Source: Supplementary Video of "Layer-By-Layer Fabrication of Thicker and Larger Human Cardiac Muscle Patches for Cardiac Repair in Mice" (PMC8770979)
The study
The authors build patches from human induced pluripotent stem cell (hiPSC)-derived cells in fibrin. One layer of endothelial cells is sandwiched between two layers of cardiomyocytes (2 million cells per layer, 1.5 × 1.5 cm mold), and the layers are sutured together. They compare these with single-layer patches of the same cells, in culture and in a mouse infarction model.

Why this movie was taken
It is part of the basic description of the layered patch in culture, on day 7 after layering. Patches were cultured on a rocking platform with electrical stimulation (4 Hz, 6.5 V/cm, 5 ms pulses); whether stimulation was on during filming is not stated. The cells are probably from the line LZ-hiPSC5. The view is a single panel that looks like unstained transmitted light, with no fluorescent marker mentioned. Which layer is in focus, frame interval and scale are not given; there is no clock or scale bar.

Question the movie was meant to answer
Do the cardiomyocytes in the patch show contractile movement at this stage, and if so, how is it distributed over the field and in time?

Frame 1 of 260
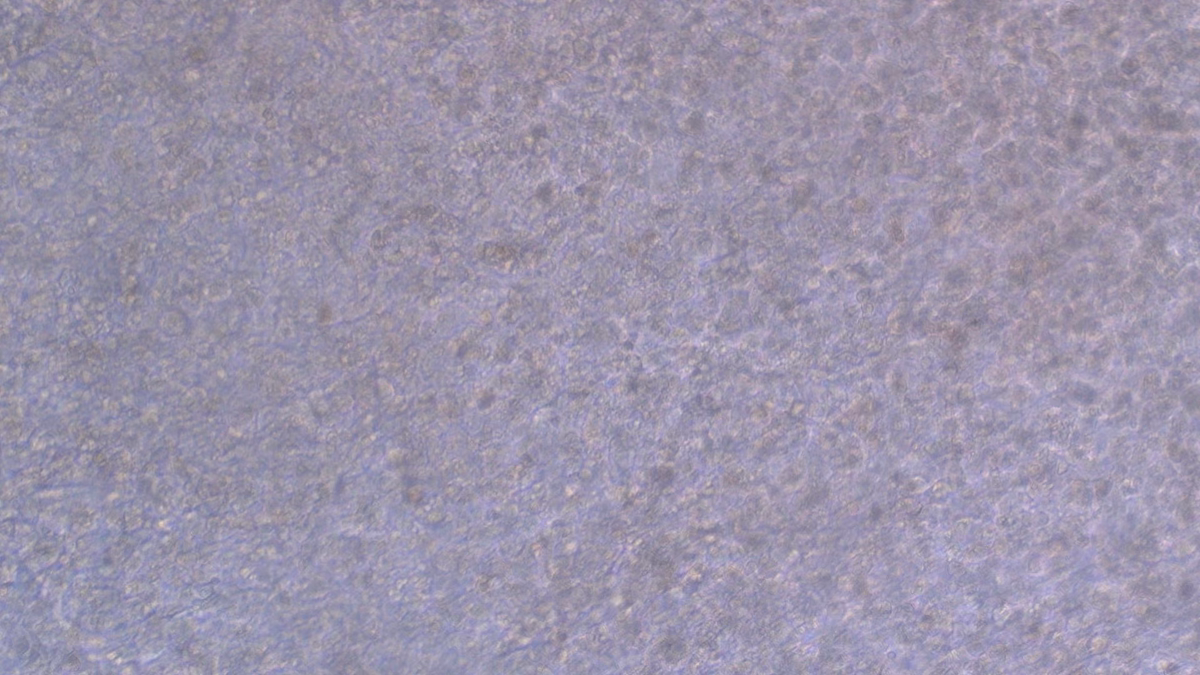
The cells here form a dense, continuous tissue, packed closely across the whole field with no cell-free gaps, as expected seven days after two hiPSC-cardiomyocyte layers were joined around an endothelial layer in fibrin. Rounded and slightly elongated bodies lie over one another, some sharp and others blurred, so cells occupy several depths. Toward one lower corner the texture runs in short, roughly parallel strands, perhaps elongated cells or fibrin under tension; elsewhere it has little common direction. Without a marker, cardiomyocytes cannot be told from endothelial cells, nor one layer from the next.

In cardiomyocytes generally, an action potential opens L-type calcium channels, calcium release follows, and myosin pulls on actin within sarcomeres until calcium is pumped away. Gap junctions pass the depolarization between neighbours, while adherens junctions and matrix transmit the force; endothelial cells do not beat but would be carried along. The movie therefore tests whether these cells contract, and whether they do so as one coupled sheet or as separate patches. Synchrony alone would not prove coupling, since field pacing, if on, could trigger many cells together.

A single frame cannot show whether the tissue is relaxed or contracted, so this one serves only as the positional reference.

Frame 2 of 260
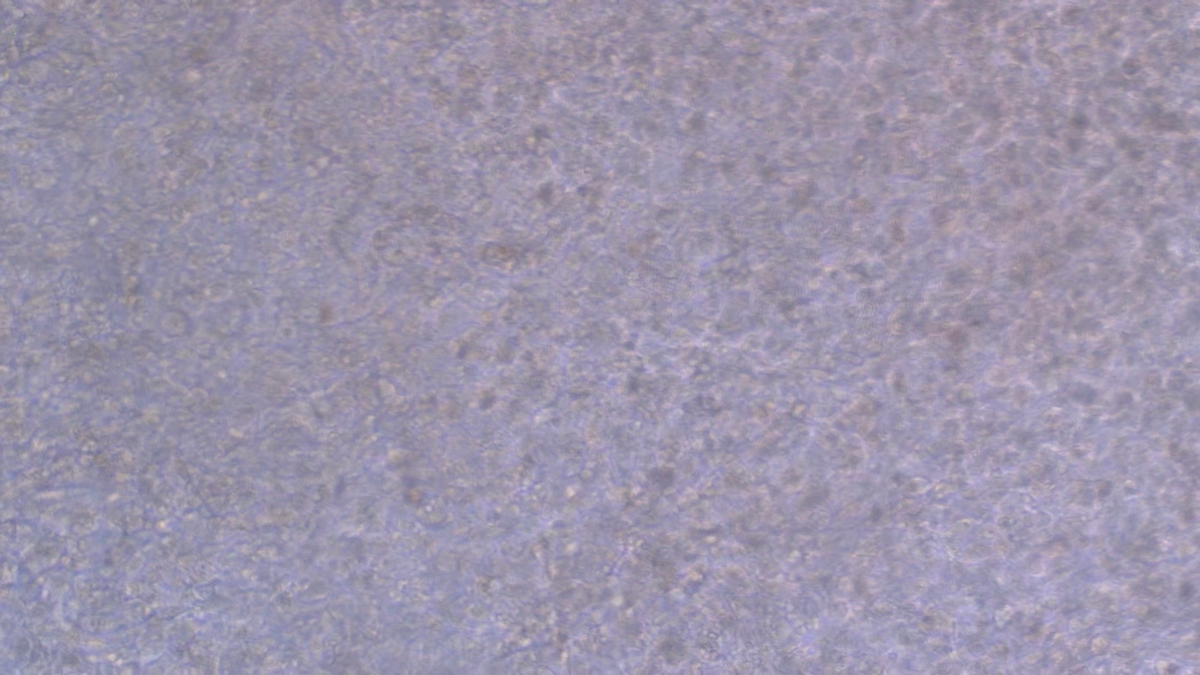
The tissue may be starting to move, but one frame step does not yet establish a beat. Fine cell outlines soften across much of the field. On the side that changed most, they draw out into short, roughly parallel streaks, while the darker cell bodies there keep nearly the same positions and neighbours. Cells moving quickly along one axis during the exposure would give this smear, so the onset of a contraction is possible: once myosin begins to pull, shortening cells would drag their neighbours through junctions and fibrin.

A shift of the whole patch, a small focus change or video compression could also soften detail, and none is excluded. The cells show no clear convergence on a centre, and no return movement has been seen, so neither active shortening nor its origin can be assigned. Contraction would need a measurable displacement that then reverses and repeats.

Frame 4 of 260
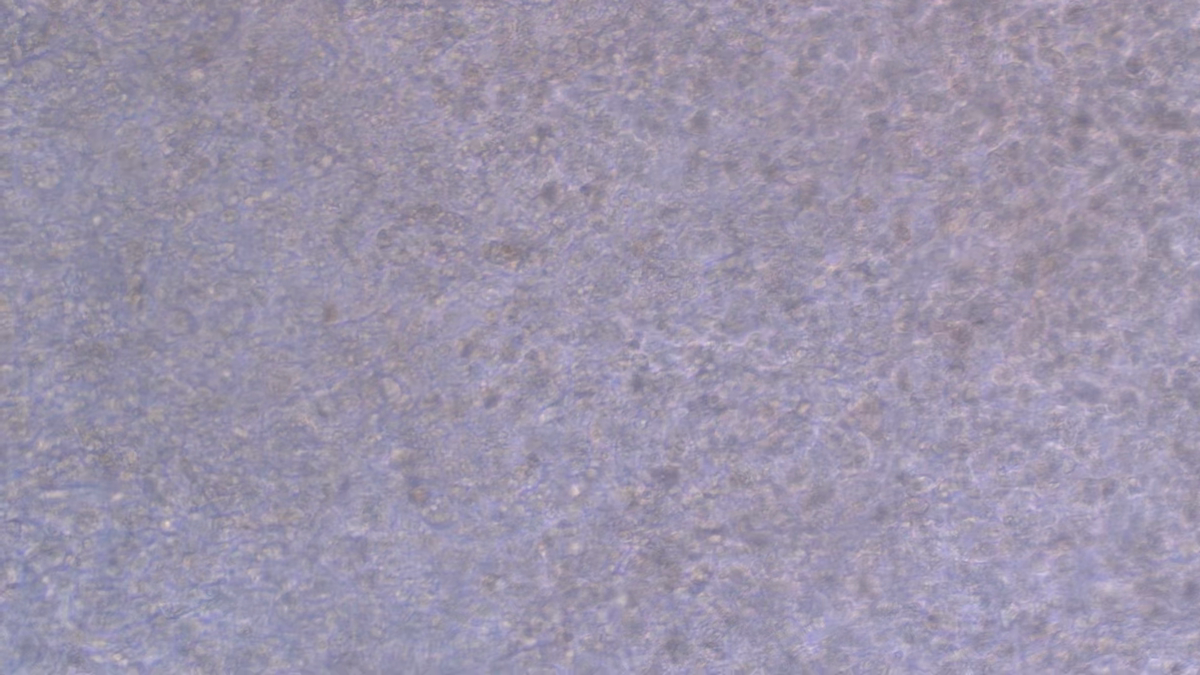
The tissue now really moves, but as one piece. Recognisable dark cells and pigmented clusters across the field are displaced by a small fraction of a cell width in the same direction, toward the side where the earlier streaking was strongest. Neighbours keep their spacing, and no region clearly shortens or stretches. The streaks lay along this same axis and many cell outlines there are now crisper, which supports motion blur as part of the previous frame's softening and suggests that the cells may be slowing.

One possibility is that cardiomyocytes shortening beyond the view are pulling this area through cell junctions and fibrin, so that active and passive cells, including endothelium, travel together. Such towing would look much like a shift of the whole patch or camera, and without local strain the frames cannot separate them. The cells have not yet returned, so a contraction–relaxation cycle remains unproven.

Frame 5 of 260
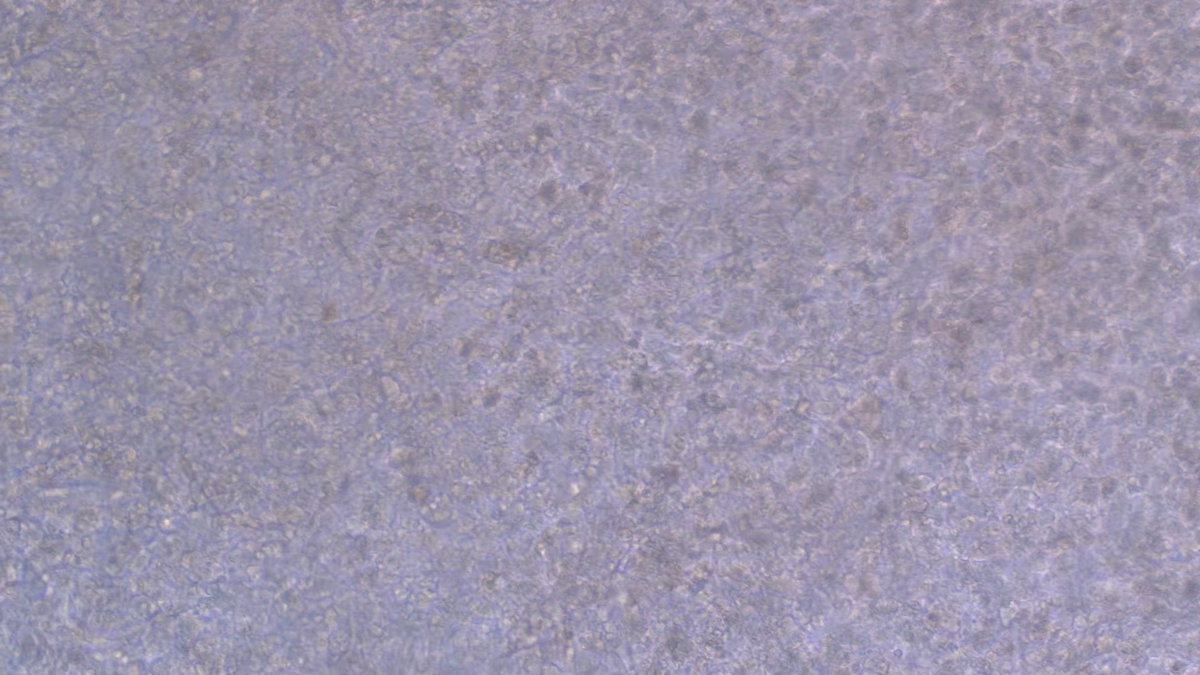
The tissue slows and turns at the far end of its excursion, but does not stop. Dark cells and pigmented clusters have all but ceased advancing toward the dark-cell-rich side; instead they slip sideways across their earlier line of travel by a very small fraction of a cell width, roughly half the distance they covered in each of the two preceding frame steps. In the central region, where short streaks ran through the tissue, small rounded cell outlines now stand out, as expected if these cells have slowed, although video compression refreshing fine detail could look similar.

If this is a beat, the patch is near peak displacement, where the pull from shortening cardiomyocytes is balanced by stretched fibrin and neighbouring cells. As calcium is pumped away and cross-bridges detach, that stored elastic tension would then draw the cells back. The sideways slip means the path already bends, which a pull and release along one straight line would not give; two pulls slightly out of step, or a vibrating dish, could. The cells keep their spacing, so local contraction remains unshown; the direction and timing of the next movement are the test.

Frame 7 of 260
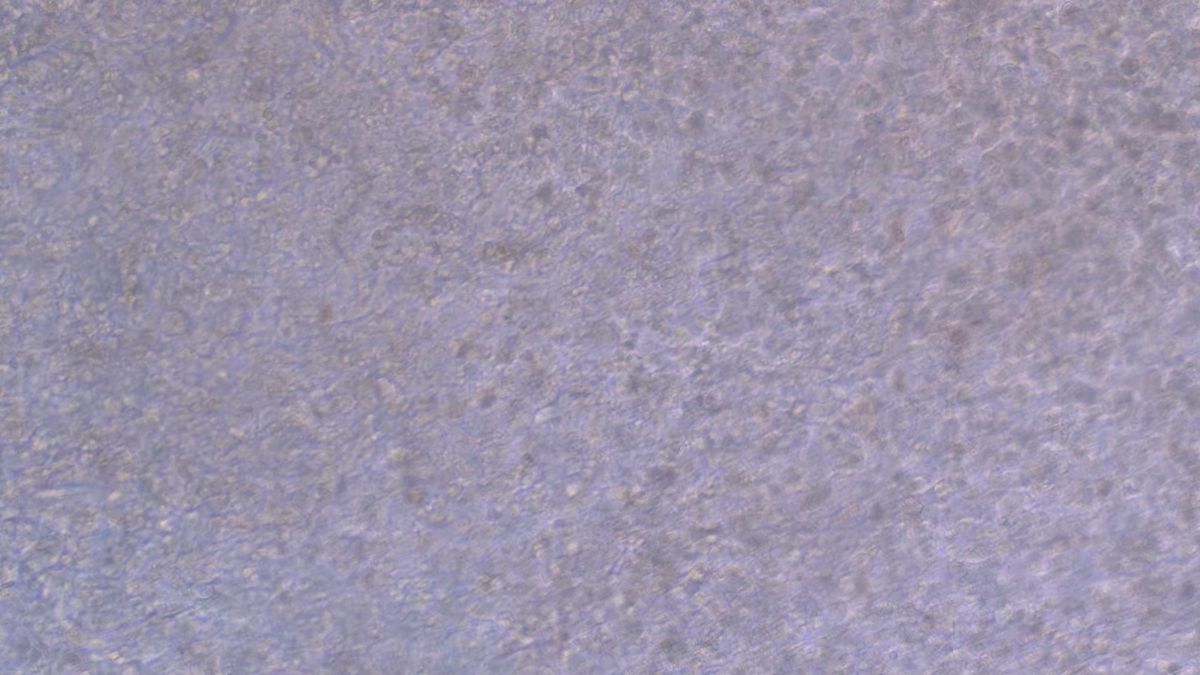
The tissue reverses and has now come most of the way back, so the first out-and-back cycle is nearly complete. Dark cells and pigmented clusters shift together along a shallow diagonal away from the side rich in dark, rounded cells, and lie only about a fifth of the excursion short of where they began in frame 1. On the dark-cell-rich side the outlines smear into short streaks along roughly the same diagonal, while many small cells on the far side look crisper; yet both sides travel back by almost the same distance, so this contrast probably comes from focal depth or compression and does not mark faster cells.

If this is a beat, the return could be elastic recoil as calcium is cleared and cross-bridges detach, or renewed shortening that pulls from another direction through junctions and fibrin. A single passive drift would not come back, though jostling of the patch or camera could. Neighbouring cells keep their spacing and converge nowhere, so a reversible movement is shown, while local contraction is not.

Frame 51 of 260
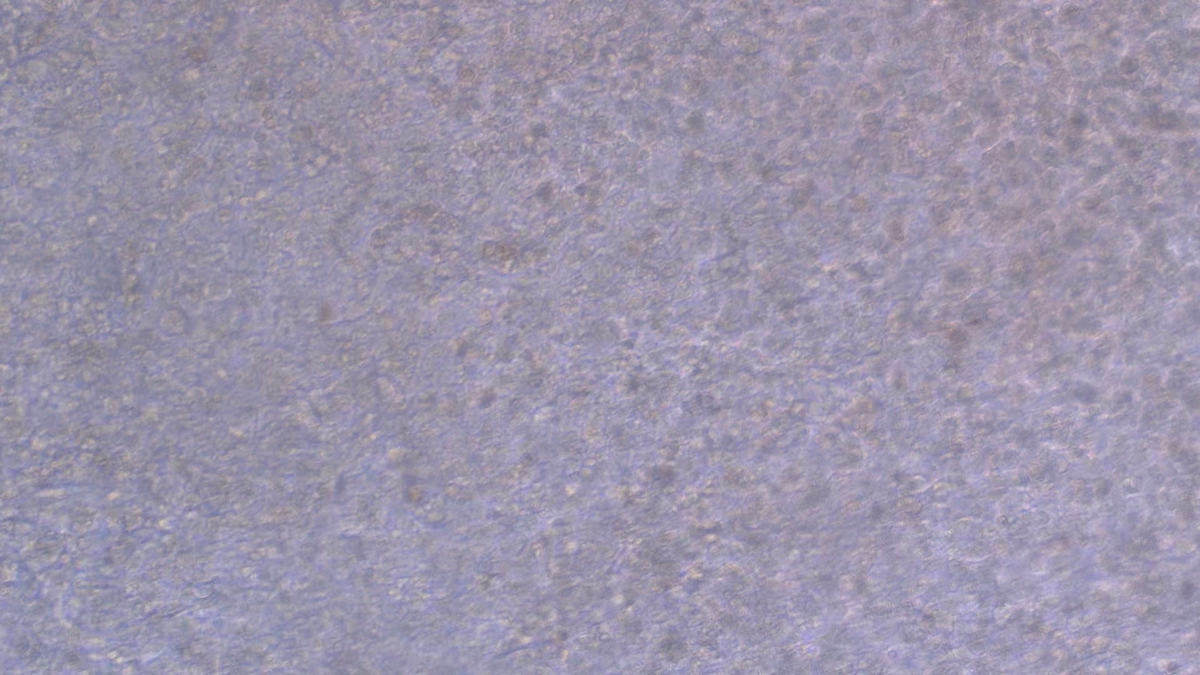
The tissue is still moving rhythmically, and its cells keep the same arrangement. Dark cells and pigmented clusters have completed seven further cycles since frame 7 and are at almost the same point of the cycle now, so they lie within a very small fraction of a cell width of their earlier positions. Each cycle takes about 6.3 frames, and outlines alternate between crisp and streaked, although compression may exaggerate this change. Regular repetition favours a sustained cycle over passive drift or a single jolt.

This is what beating cardiomyocytes would do: calcium-triggered shortening loads fibrin and cell junctions, and elastic recoil restores the sheet as calcium is cleared. The absence of accumulated displacement suggests the recoil is nearly complete. At about 25 frames per second, the cycle would be near 4 Hz, the culture pacing rate, but the frame interval and pacing status are unknown. The cells still show no clear local shortening, so the contracting source may lie outside this view or focal plane, and external vibration remains possible.

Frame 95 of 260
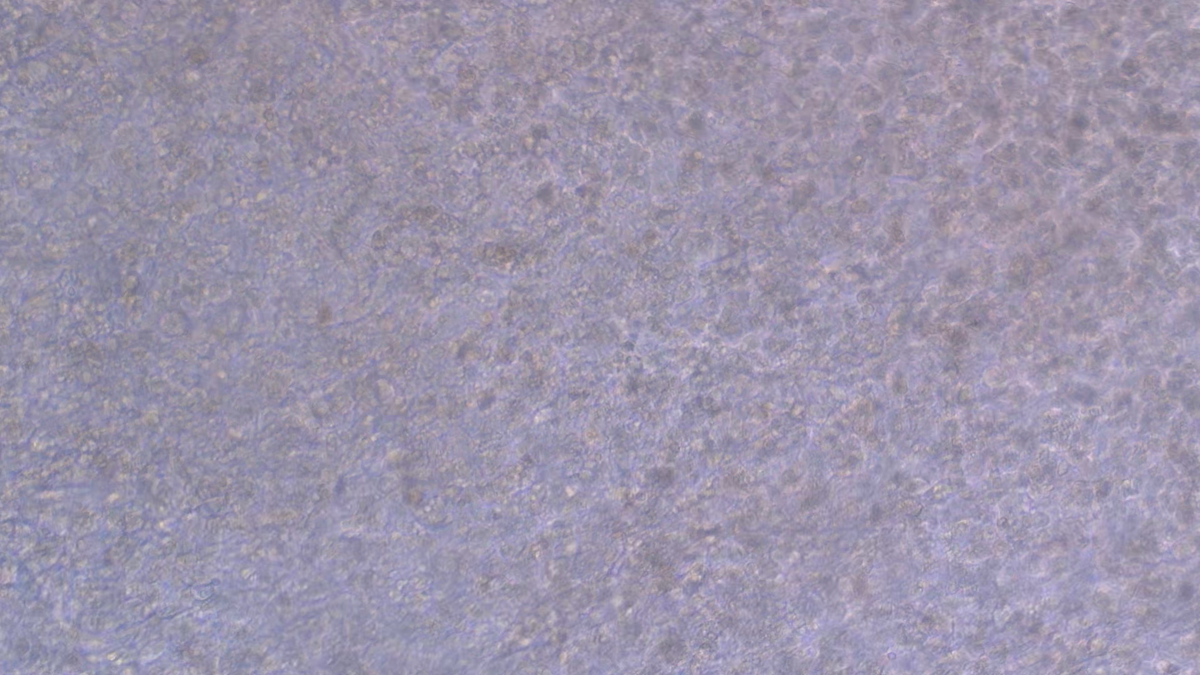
The tissue keeps up the same small rhythmic movement without changing its structure. Dark cells and pigmented clusters have the same neighbours and almost the same positions as seven cycles earlier, so the fibrin and cell junctions show no visible slip, tearing or lasting shortening. Among the rounded cells on the dark-cell-rich side, outlines smear into streaks as the cells move, sharpen near the far end of the excursion, smear again on the way back, and are crisp now; the whole loop takes about six frames.

If cardiomyocytes drive this, calcium is probably being released and cleared on a regular schedule, with elastic recoil resetting the sheet each time. In one study, hiPSC-cardiomyocyte clusters left to beat on their own ran at 0.8–1.9 Hz (PMC6773847), so a rate near 4 Hz, if playback is real time, would point to pacing or vibration. Re-entry is a third possibility: in closed rings of hiPSC-cardiomyocytes, circulating waves drive 2–4 Hz beating without stimulation (PMC7070090). Streaking looks weaker on the side opposite the dark cells, but both sides swing by the same amount to within about 5%, so the pull does not fade between them. Local shortening remains unshown.

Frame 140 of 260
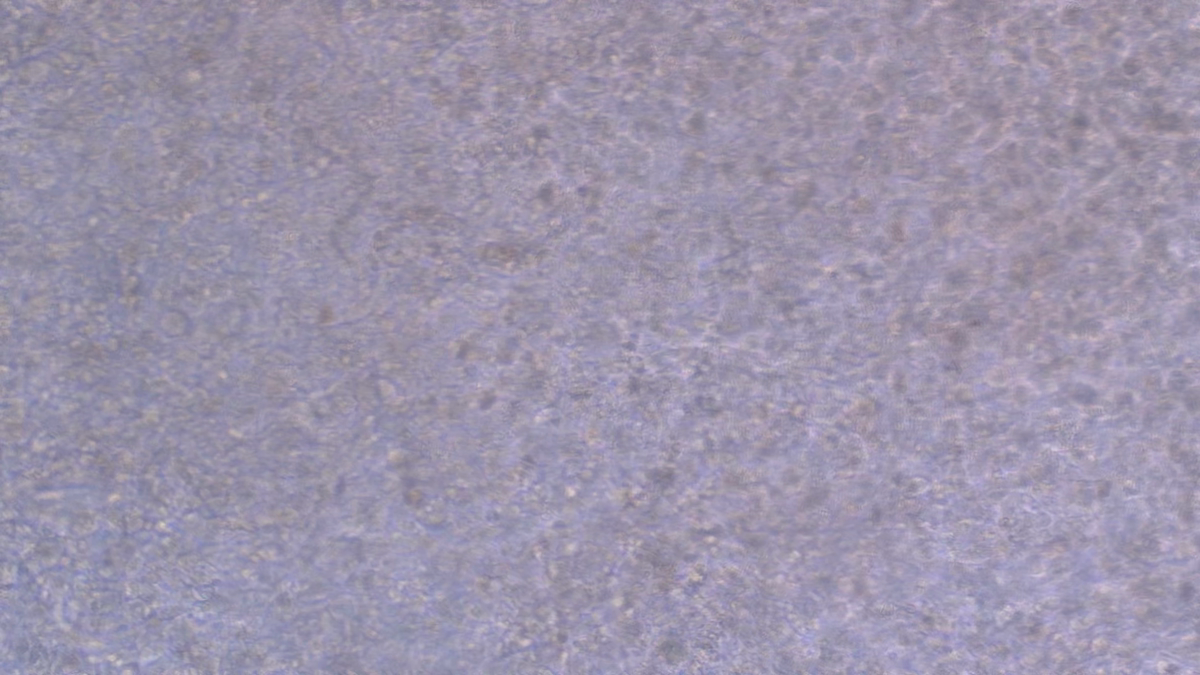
The tissue still moves to and fro as a coherent sheet, with no sign of fatigue or remodelling. Dark cells and pigmented clusters keep their neighbours and return to nearly the same places, so fibrin and cell junctions hold without lasting slip. The cells sharpen at both ends of the excursion and streak in between, about two or three frames each way, with no long rest. A heartbeat-like twitch usually has a fast pull, slower relaxation and a diastolic pause. Seven successive cycles sample the loop at different points and together look nearly sinusoidal, as very fast pacing or re-entry with almost no diastole, or vibration, would give.

The tissue does not move quite simultaneously. The edge with the stranded corner lags the opposite edge by about one seventh of a cycle, while cells along the same level, from the dark-cell-rich side to the far side, move almost together. Excitation spreading across coupled cardiomyocytes could cause such a delay. But it grows evenly, lies parallel to the image edge and equals about one recorded-frame time, as expected if the camera reads the image line by line, so it is not evidence of conduction. No cell visibly shortens against its neighbours.

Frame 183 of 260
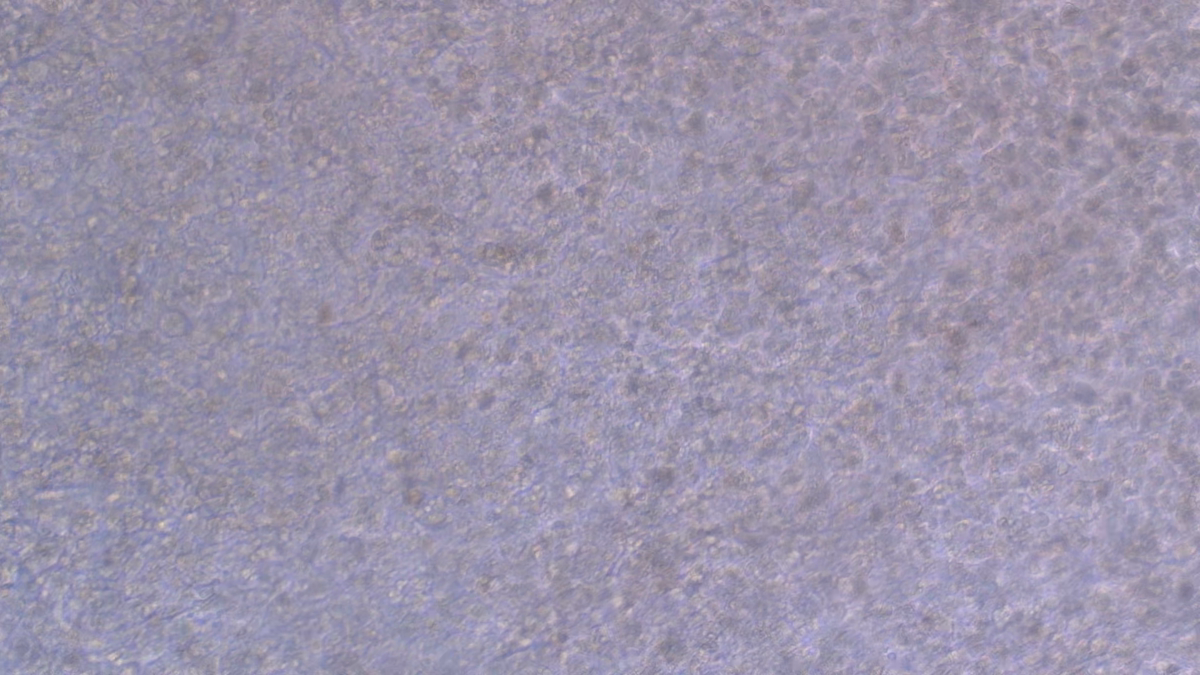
The tissue keeps its rhythm and its structure, and its cells circle instead of retracing one line. In each cycle they travel toward the dark-cell-rich side along a path slightly nearer the stranded edge, turn, and return along a path slightly nearer the opposite edge, so every cell draws a flat loop about half as wide as it is long, always in the same sense. In the cycle ending here, cells near the dark-cell-rich side streak almost level on the way out, sharpen at the far end, streak along a shallow diagonal on the way back, and are crisp again now.

Cardiomyocytes could produce this if regions beyond the view shorten and relax slightly out of step, or if fibrin and stretched junctions recoil along a different line from the active pull. A dish vibrating on two axes would also trace a smooth ellipse, and the loop is nearly the same size and sense across the field, which suits vibration or a single remote pull better than many local contractions. The steady period suits pacing or vibration, though a steady intrinsic pacemaker or re-entry is possible. Neighbouring cells keep their spacing, so local shortening remains unshown.

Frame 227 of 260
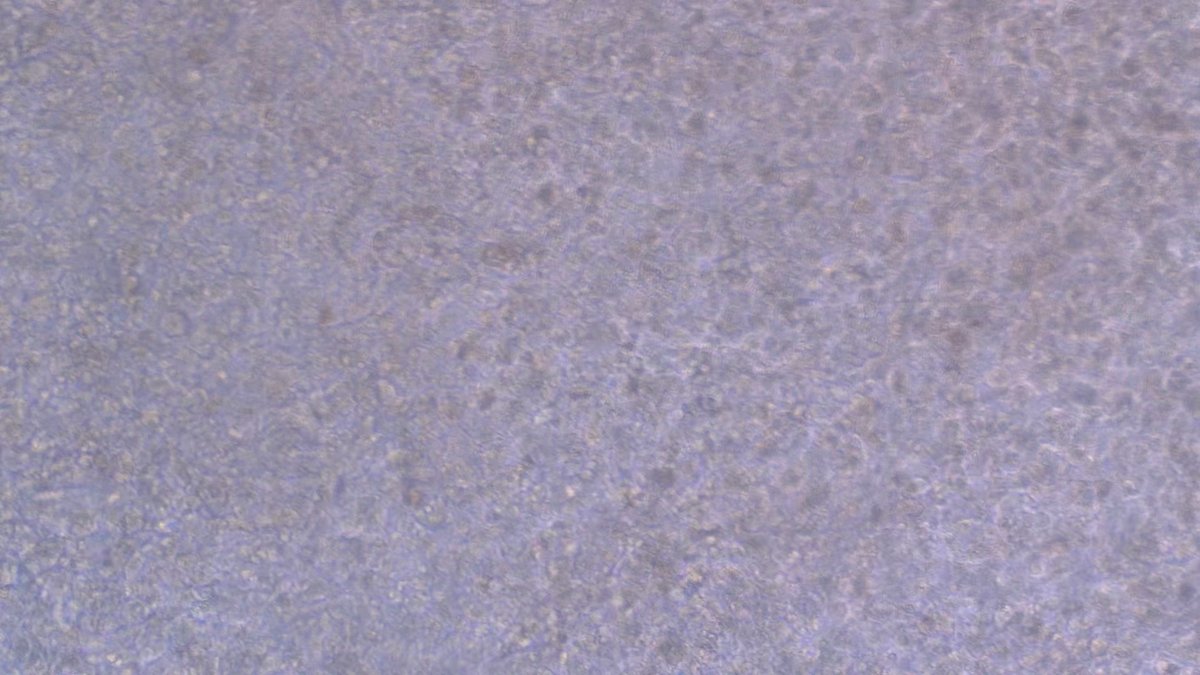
The tissue keeps cycling in the same way, and its structure has not visibly changed over about seven more loops. Dark cells and pigmented clusters hold their neighbours and are back at nearly the same point of the loop as at frame 183, so the fibrin and cell junctions still return the sheet after each excursion. The cells go round in the same sense, with the same size of loop; streak direction varies from frame to frame because only about six images sample each loop.

The crisp phase falls at a different point than an exact six-frame repeat predicts because the cycle lasts about 6.26 frames. Every fourth or fifth frame step covers about twice the usual motion, as if a recorded frame had been dropped, so small unevenness within a cycle should not be read as arrhythmia.

In one study, hiPSC-cardiomyocyte clusters beating on their own varied by about 3% between beats (PMC6773847). The tissue here shows no accumulated timing drift, which leans toward pacing, re-entry or vibration over a free-running pacemaker. Any of these could sustain the motion, and no group of cells visibly shortens against its neighbours, so the movie still shows coherent rhythmic motion and not local contraction.

